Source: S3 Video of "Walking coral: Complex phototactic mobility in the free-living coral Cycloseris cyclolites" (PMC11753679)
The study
The authors collected small, unattached corals off Cairns, Australia, kept them in laboratory aquaria at about 25 °C, and exposed them to blue or white LED light in blacked-out tanks. They recorded their behaviour by time-lapse over up to 24 hours.

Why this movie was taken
To see the coral's underside, which cameras above cannot show. The coral sits directly on the bare glass bottom of a raised aquarium, without sediment. The main view is from below through the glass, with a Dino-Lite portable light microscope; the inset at top right is the topside view from an iPad. Illumination looks blue; the related figure describes a blue source (about 480 nm) at the bottom left corner of its image, but the direction is not stated for the movie itself. No stain or genetic marker is described, and colours were not adjusted. Frame interval, playback speed and scale are not given for this movie, and the frames shown carry no clock or scale bar.

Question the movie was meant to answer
What do the coral's underside and peripheral tissues do under directional light, how do they contact the glass, and does the coral's position change?

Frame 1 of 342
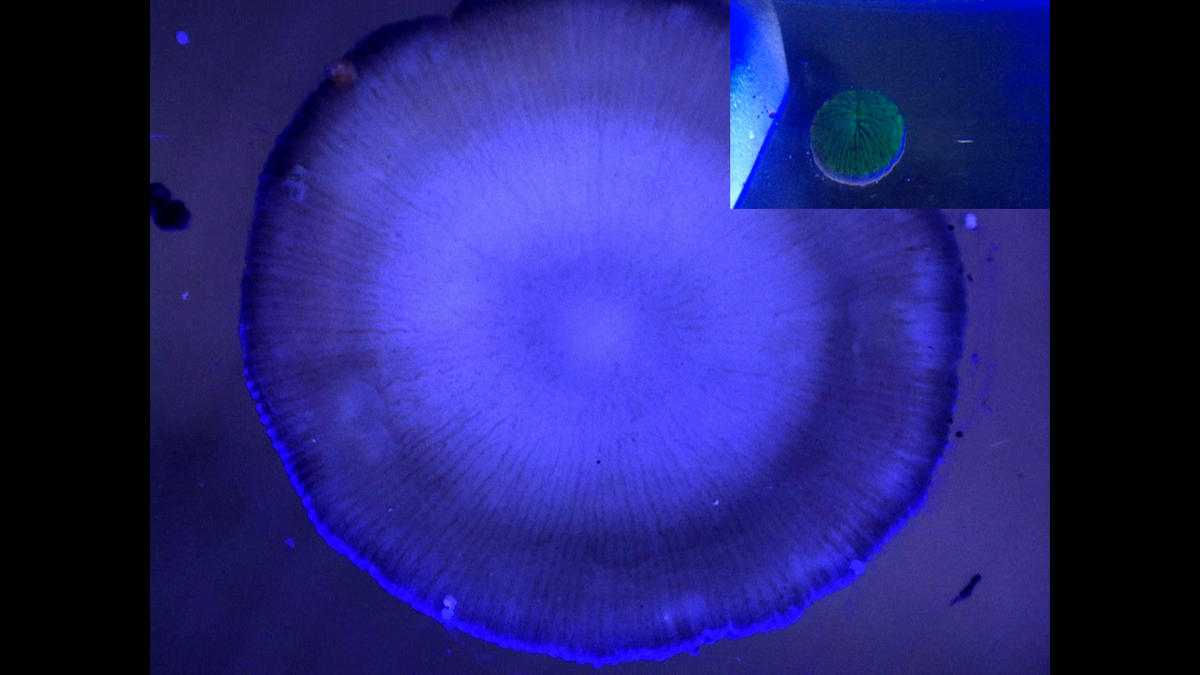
The animal is a single large coral polyp, a living sheet of tissue over a disc of aragonite. Its oral face, in the inset, carries radiating septa around a central mouth, and its tissues usually host photosynthetic algae. Its aboral face, the main view, is a thin tissue layer over fine radial ribs, the costae, which converge on the centre.

With no foot or stalk, a free-living mushroom coral must work with soft tissue. In related corals, cilia and the mouth fill the gut cavity with water, so the tissue swells as a hydrostatic skeleton. Muscle fibres then deform it, while cilia and mucus clear sediment. The experiment asks whether directional light recruits such movements at the margin and underside, and whether pushing against smooth glass can shift a heavy skeleton.

At the start the polyp looks mostly contracted: costae are distinct almost to the edge, the outline follows the disc, and no broad tissue skirt spreads over the glass. A narrow, scalloped fringe along one side of the margin is probably peripheral tissue, though oblique light could brighten it. The broad pale centre may reflect thin tissue over skeleton, closeness to the glass or uneven lighting, so contact cannot yet be assigned. One frame cannot show movement.

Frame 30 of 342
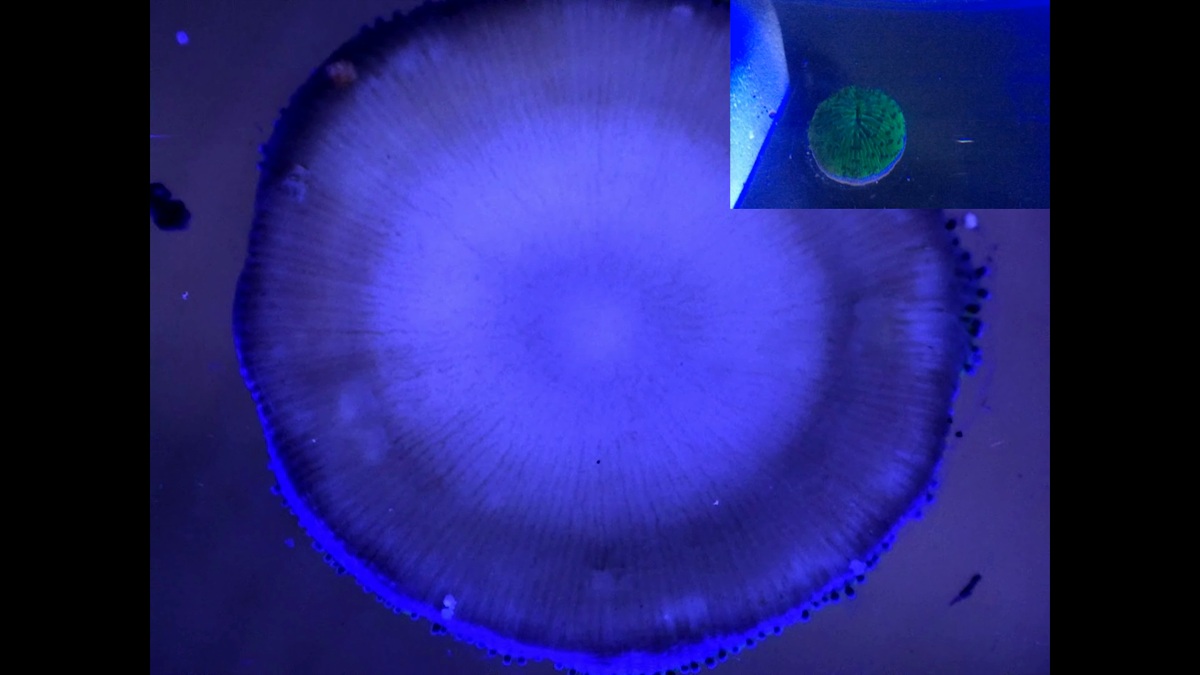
The polyp inflates its margin in pulses, pushing soft tissue beyond the skeletal rim and then drawing it back. Early in the interval the fringe billowed into loose folds; it then subsided to a thin, smooth band, and now it swells again into a broader rim. Because the fringe changes shape while the costae stay put, it is living tissue, as the first note suspected. Water forced into the gut cavity, alternating with muscle contraction, would probably explain the cycle.

Small rounded knobs have also emerged around much of the margin, on opposite sides of the disc. They are probably tentacle tips, though inflated tissue lobes are possible. The oral face has become mottled with dark spots, consistent with tentacles expanding there too. This broad response fits general polyp expansion and does not yet show steering by light. The costal centre has not visibly shifted against marks on the glass, so soft-tissue movement has not produced net travel.

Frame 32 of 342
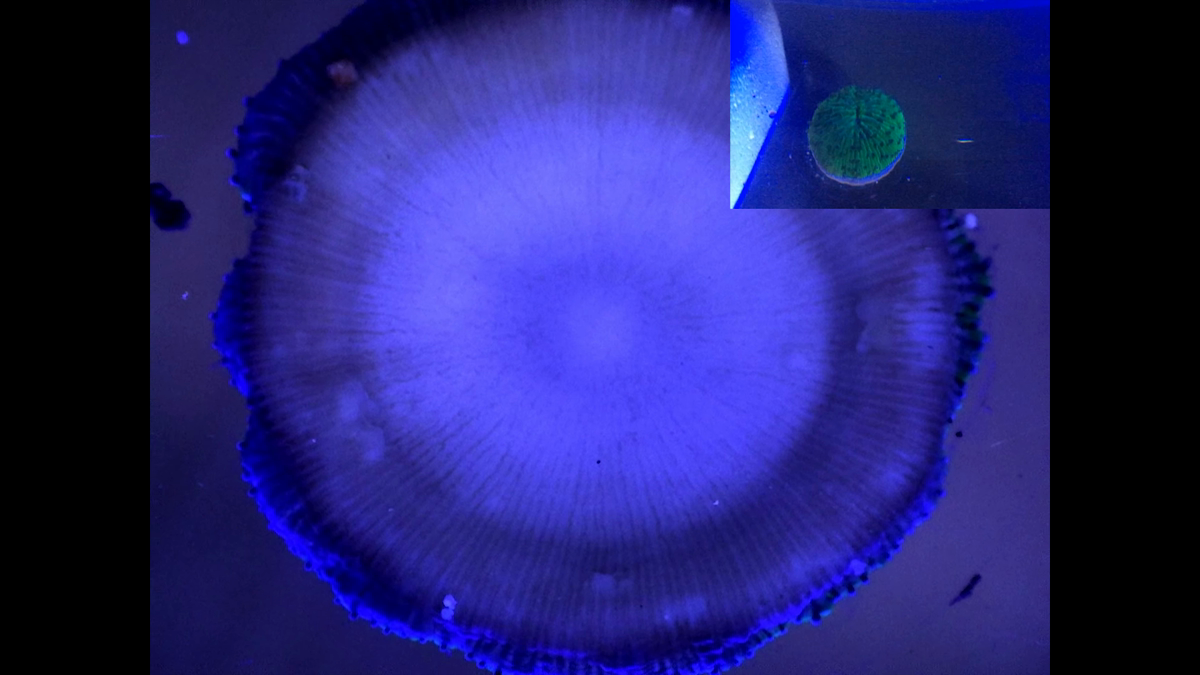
The coral throws its marginal tissue outward in its first full pulse, about 26 frames after the weaker billow seen early on. Abruptly, the margin spreads beyond the skeletal rim as a pleated skirt. Its bright edge moves outward with it, leaving a dark fold of tissue between edge and skeleton. The small knobs now sit along or merge into the skirt's frilled outer edge, so they belong to expandable soft tissue, though tentacle tips remain only the likelier reading.

The skirt widens on several sides but unevenly: on one side it bulges into separate lobes with narrow notches between them. Gut-cavity water probably fills the marginal tissue while local muscle tone, or drag on the glass, holds back the notches. Because the light direction is unstated, this asymmetry cannot yet be called a response to light.

The costal centre and rim stay in place against marks on the glass, so this pulse produced no visible travel. It may extend the tissue's reach over the glass, but grip is not demonstrated.

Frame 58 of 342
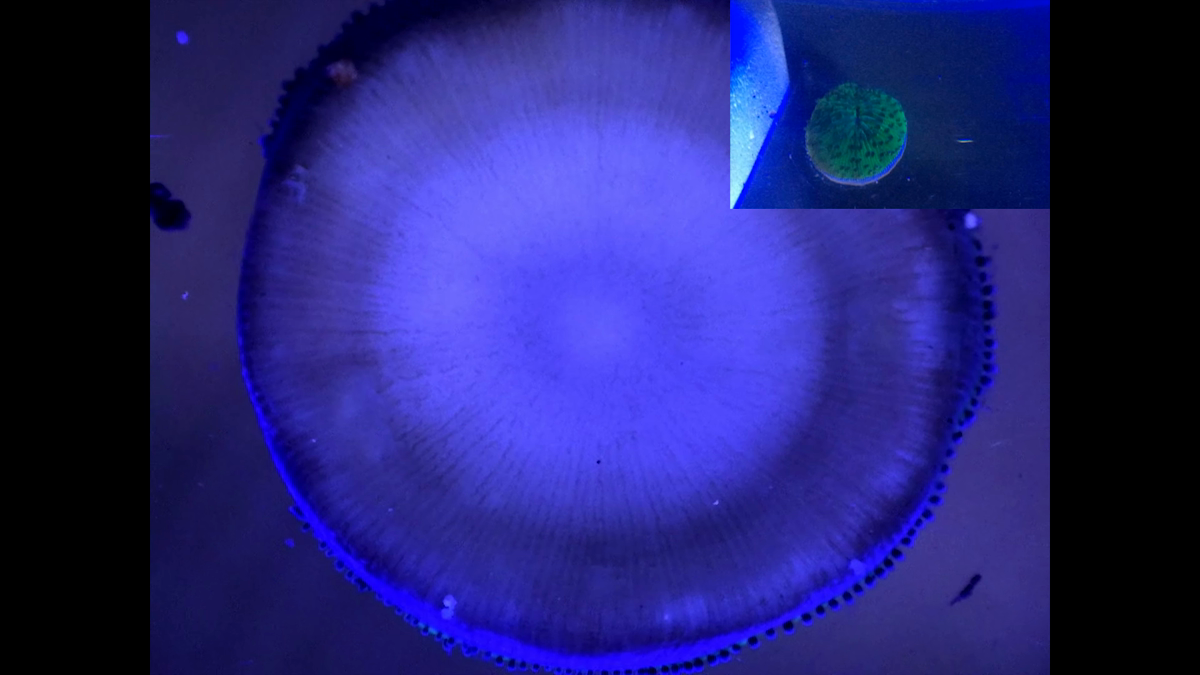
The coral ends the pulse by withdrawing its skirt, then settles into a steadier, more moderate expansion. The pleated lobes persist briefly, then collapse within a few frames into a thin, smooth band along the rim. Shortening of marginal muscle, pushing water back into the gut cavity, would probably explain so fast a retreat.

The later phase is slower: evenly spaced, dark-tipped knobs emerge around much of the margin while dark spots become more distinct across the oral face. This matching regularity strengthens the reading of knobs as tentacles, extended separately from the skirt. One flank of the margin stays smooth, but a light response cannot be inferred from that.

On the underside, sharp-edged pale patches fade and the costae soften slightly. Aboral tissue may be swelling over the ribs or changing its contact with the glass, though a small focus change could look similar. The costal centre holds its place against marks on the glass, so this complete inflation–retraction cycle has yielded no visible travel.

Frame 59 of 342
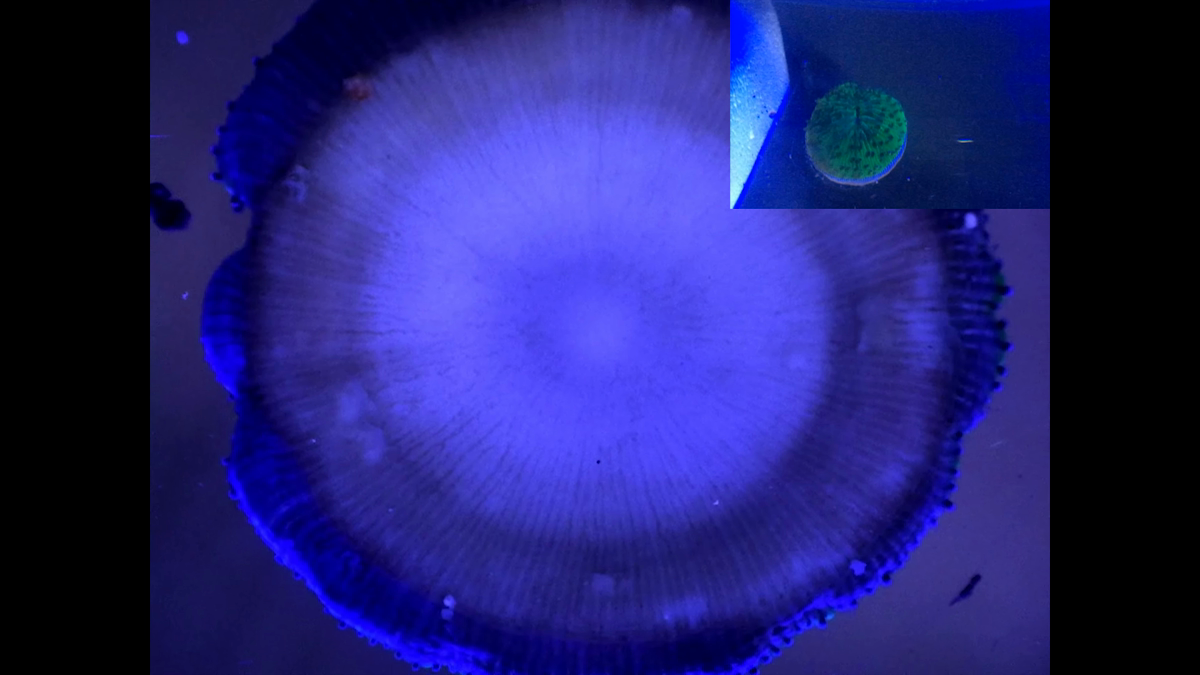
The coral launches a second full marginal pulse, about 27 frames after the first. Within one frame step, the thin band along the rim becomes a broad, ribbed skirt reaching well beyond the skeleton. The flank that had stayed smooth now bulges into lobes separated by deep notches, so it was not unresponsive, only quieter between pulses. The knobs ride outward on the skirt's edge, supporting the idea that tentacles and skirt belong to one fluid-filled system. Water moving into the margin as its muscle relaxes would probably explain this, but the flow itself is not visible.

The underside changes with the skirt: sharp-edged pale patches return and the costae stand out again. Because the patches had faded between pulses, aboral tissue is probably thinning or settling closer to the glass as fluid shifts outward, though a focus change from slight lifting or lowering of the disc could look alike.

The costal centre remains in place, so this outward stroke has produced no visible travel.

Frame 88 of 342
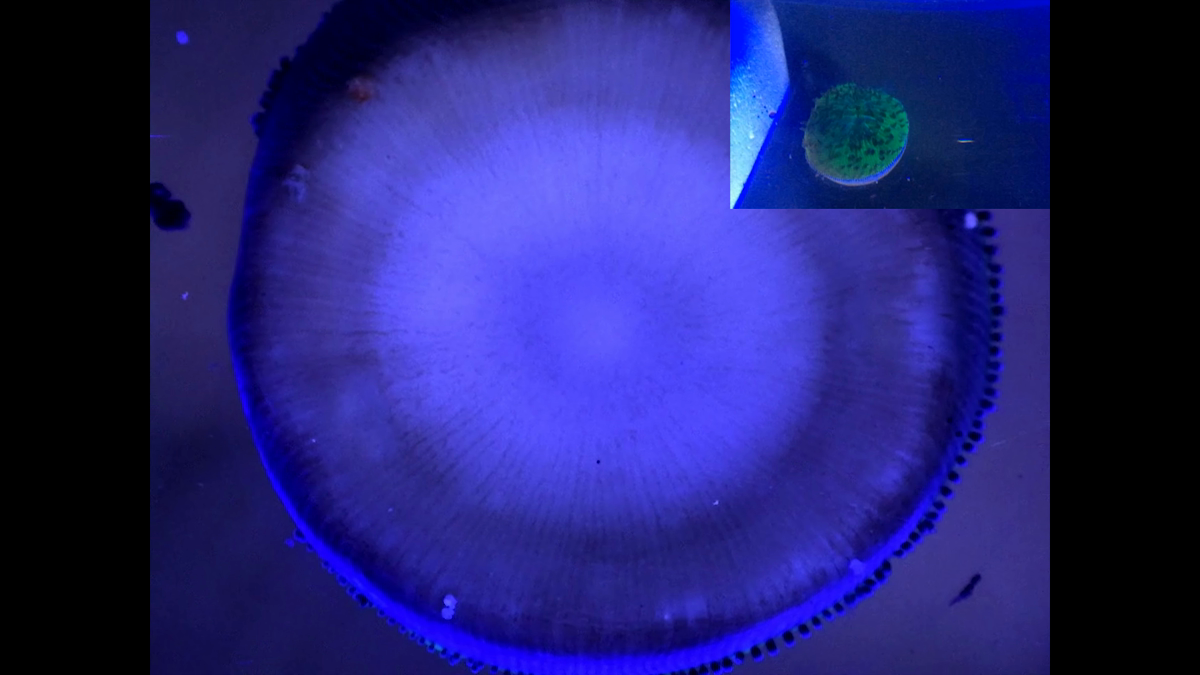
The coral withdraws its second skirt and returns to moderate expansion, repeating the earlier cycle. The lobes first shrink into a crumpled, knobbed frill, then smooth into a narrow band. This retreat takes several frames, slower than the one-step outward stroke. Marginal muscle probably gathers the tissue inward as fluid drains back.

With the skirt in, dark-tipped knobs form a regular row along much of the margin and slowly become more prominent on one flank, while dark spots on the oral face enlarge. Fluid probably now fills the tentacles rather than the skirt. The flank that had lobed deeply is smooth again, so the regional difference recurs, but whether light, anatomy or viewing angle causes it is unknown.

The pale aboral patches outlast the skirt's first retreat, then blur as the knobs become prominent. That order links them to the cycle, through tissue swelling or slight lifting of the disc. The costal centre has not visibly moved, so two cycles have yielded no clear travel.

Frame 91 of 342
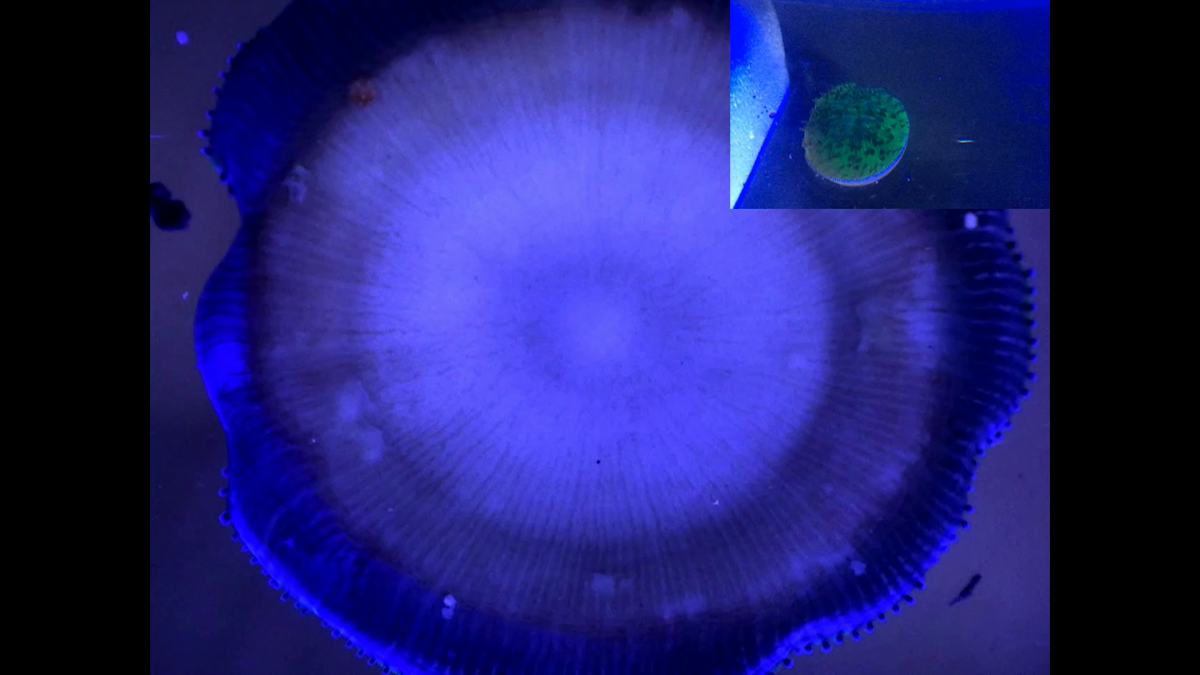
The coral fires a third marginal pulse, about as many frames after the second as the second followed the first. That spacing suggests an internal rhythm rather than isolated twitches, though real time is unknown. The stroke is staged: the rim first widens modestly around much of the disc, then balloons into a lobed skirt. The smooth flank again forms lobes, one nearly free of knobs.

As the skirt fills, the dark knobs shrink to small beads on its edge, consistent with fluid leaving the tentacles for the margin. Fine radial lines roughly in register with the knobs probably mark mesenteries, the partitions dividing the gut cavity.

Aboral patches begin sharpening during that first modest widening, and the costae become crisper. The patches recur at the same sites, so they may mark fixed places where the underside presses closer to the glass, though refocusing remains possible. The costal centre has not visibly moved, so this stroke too yields no clear travel.

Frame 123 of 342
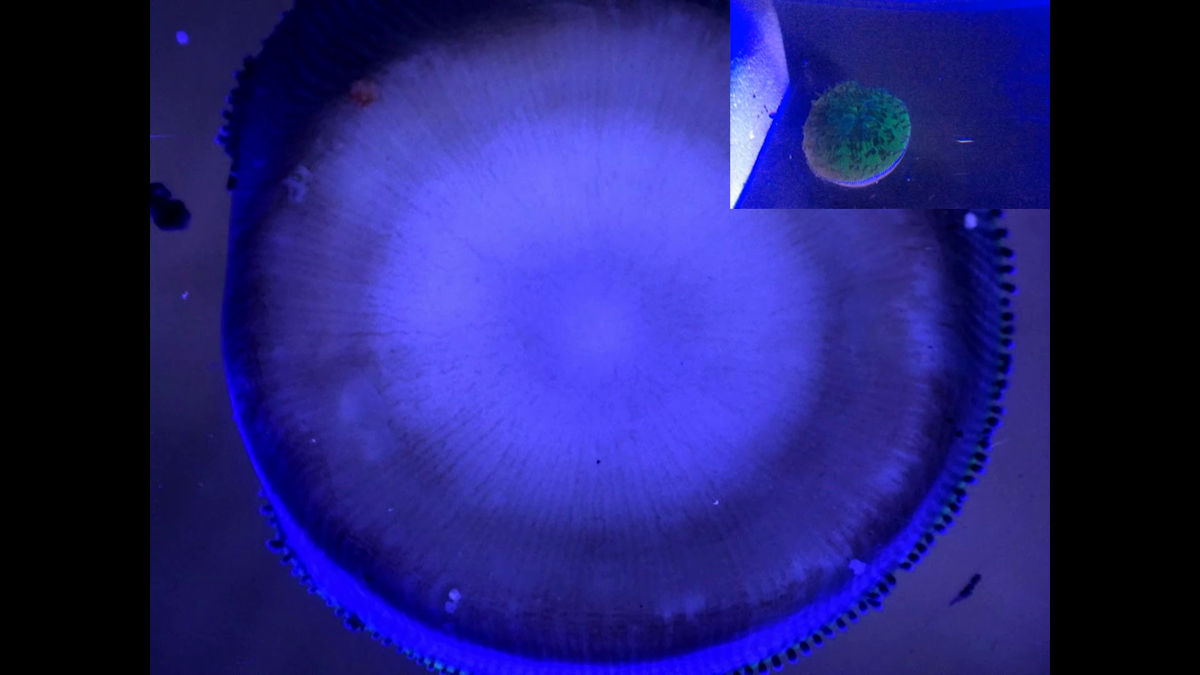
The coral ends its third pulse, gathers in its skirt and then re-extends its tentacles. Just after the stroke the skirt stays at full reach but its smooth lobes pucker into a frill edged with small knobs and crossed by radial lines; it then draws in over about ten frames to a band. A few frames after the underside stroke, the oral face swells and its dark spots nearly vanish, as if the topside view registered the same stroke slightly late. Tentacles therefore probably shorten during the inflation itself, by muscle contraction or by fluid leaving them, rather than in a separate whole-polyp contraction.

The puckered flank briefly shows small knobs even where its lobe looked bare. Its smoothness at rest therefore probably reflects tentacles withdrawn or hidden from below, not absent.

During the long quiet phase, knobs elongate elsewhere, oral spots return and aboral patches blur, as after earlier pulses. The rim widens only slightly at the end. No fourth stroke has appeared about 32 frames after the third, so the rhythm is loose at best, though this widening could be a prelude. The costal centre shows no clear travel.

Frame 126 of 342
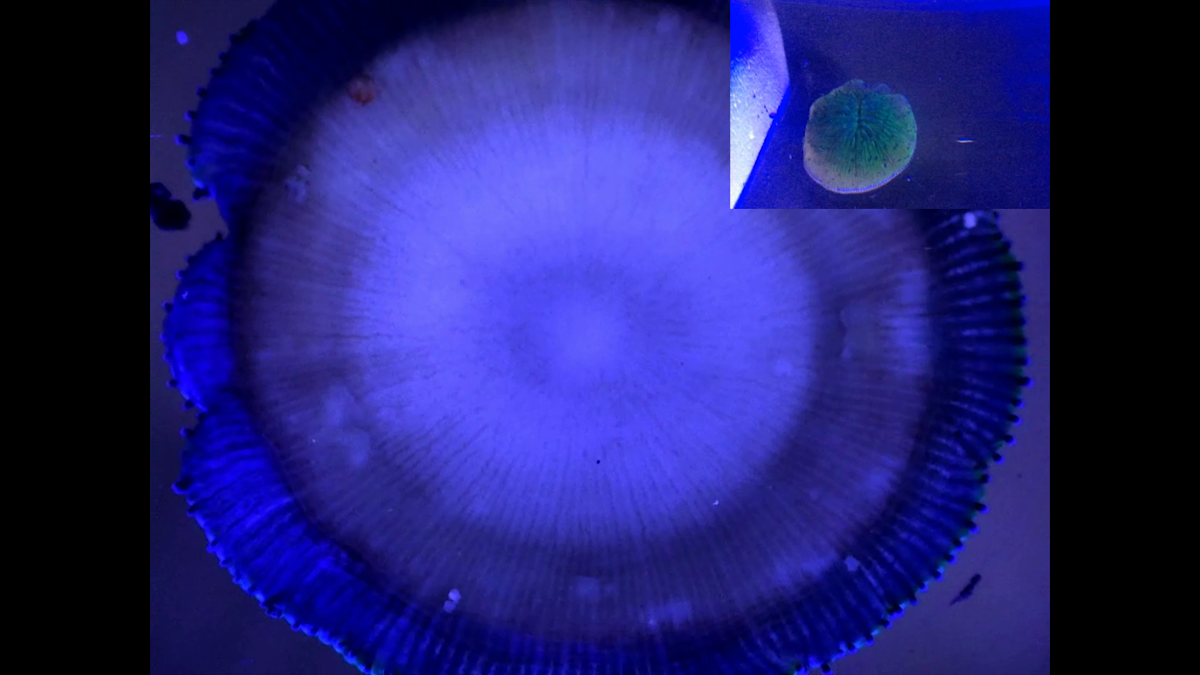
The coral fires a fourth marginal pulse, about 35 frames after the third, so the slight widening was probably its prelude and a loose rhythm looks more likely again. The stroke has two phases. The margin first fills broadly around the disc, tentacles shorten, oral dark spots fade and aboral patches sharpen, while the skeleton hardly moves. One step later the leading flank breaks into notched lobes with small knobs along their edges, supporting hidden tentacles there, and the trailing knobs are reduced to beads. Tentacle shortening thus accompanies the filling, probably as muscle and fluid act on the margin.

Only in this second phase does the body move, the first convincing travel. Costal centre, aboral patches and far rim all shift by about 2% of disc width toward the deeply lobed flank, while reference specks stay fixed, and the trailing skirt edge draws in with the rim. That common direction argues against simple refocusing. Inflation therefore probably prepares the slide by bracing or unweighting the skeleton, and contraction may then move it, though tilt could contribute. Whether the shift survives retraction, or points toward the light, remains open.

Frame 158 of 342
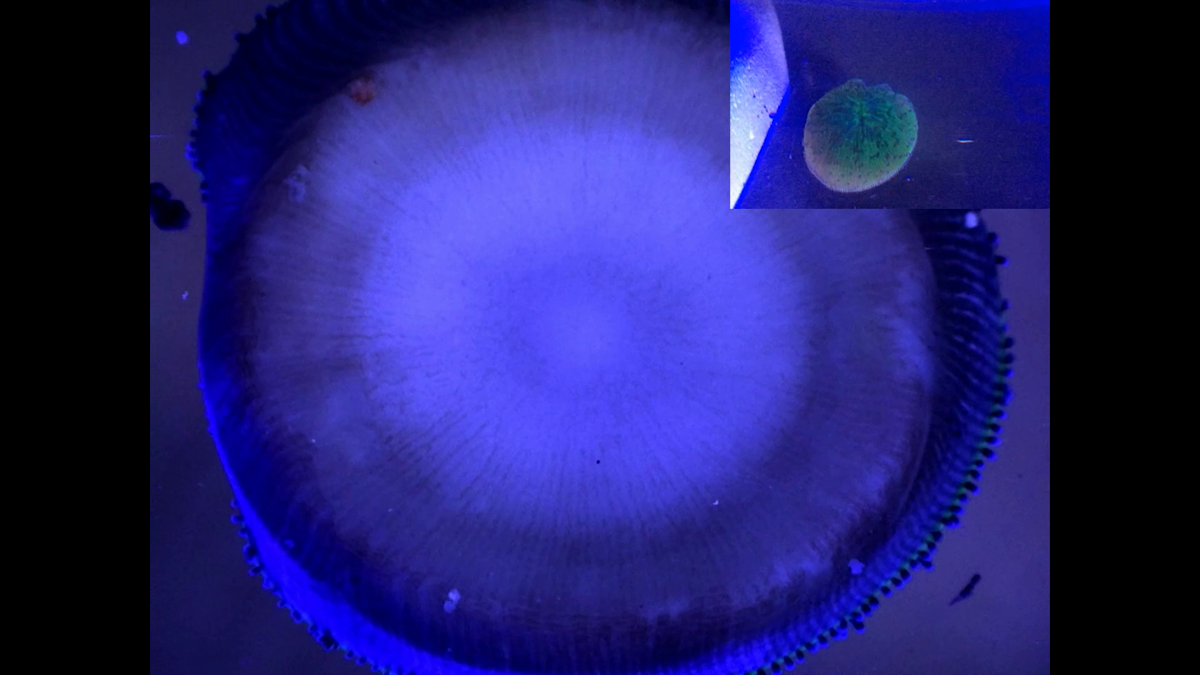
The coral retracts its fourth skirt, refills its tentacles and then begins another marginal inflation. The notched lobes at first shrink only a little, then collapse within a few frames into a smooth band, probably through marginal muscle contraction. Knobs lengthen afterwards as dark spots return to the oral face, and the aboral patches blur again. The lobed flank briefly bares a few small knobs before smoothing, which again suggests tentacles are hidden there.

Over the last frames the pleated margin gradually widens on the opposite flank and on one part of the near side, while the knobs stay long. About 32 frames after the last stroke, this resembles the fourth pulse's prelude, so slow local filling probably precedes the fast stroke.

The costal centre shows no obvious rebound against specks on the glass, so the earlier small shift seems at least largely retained. That would favour ratchet-like displacement over a temporary tilt, although the shift is near the limit of what can be judged and its relation to the light is unknown.

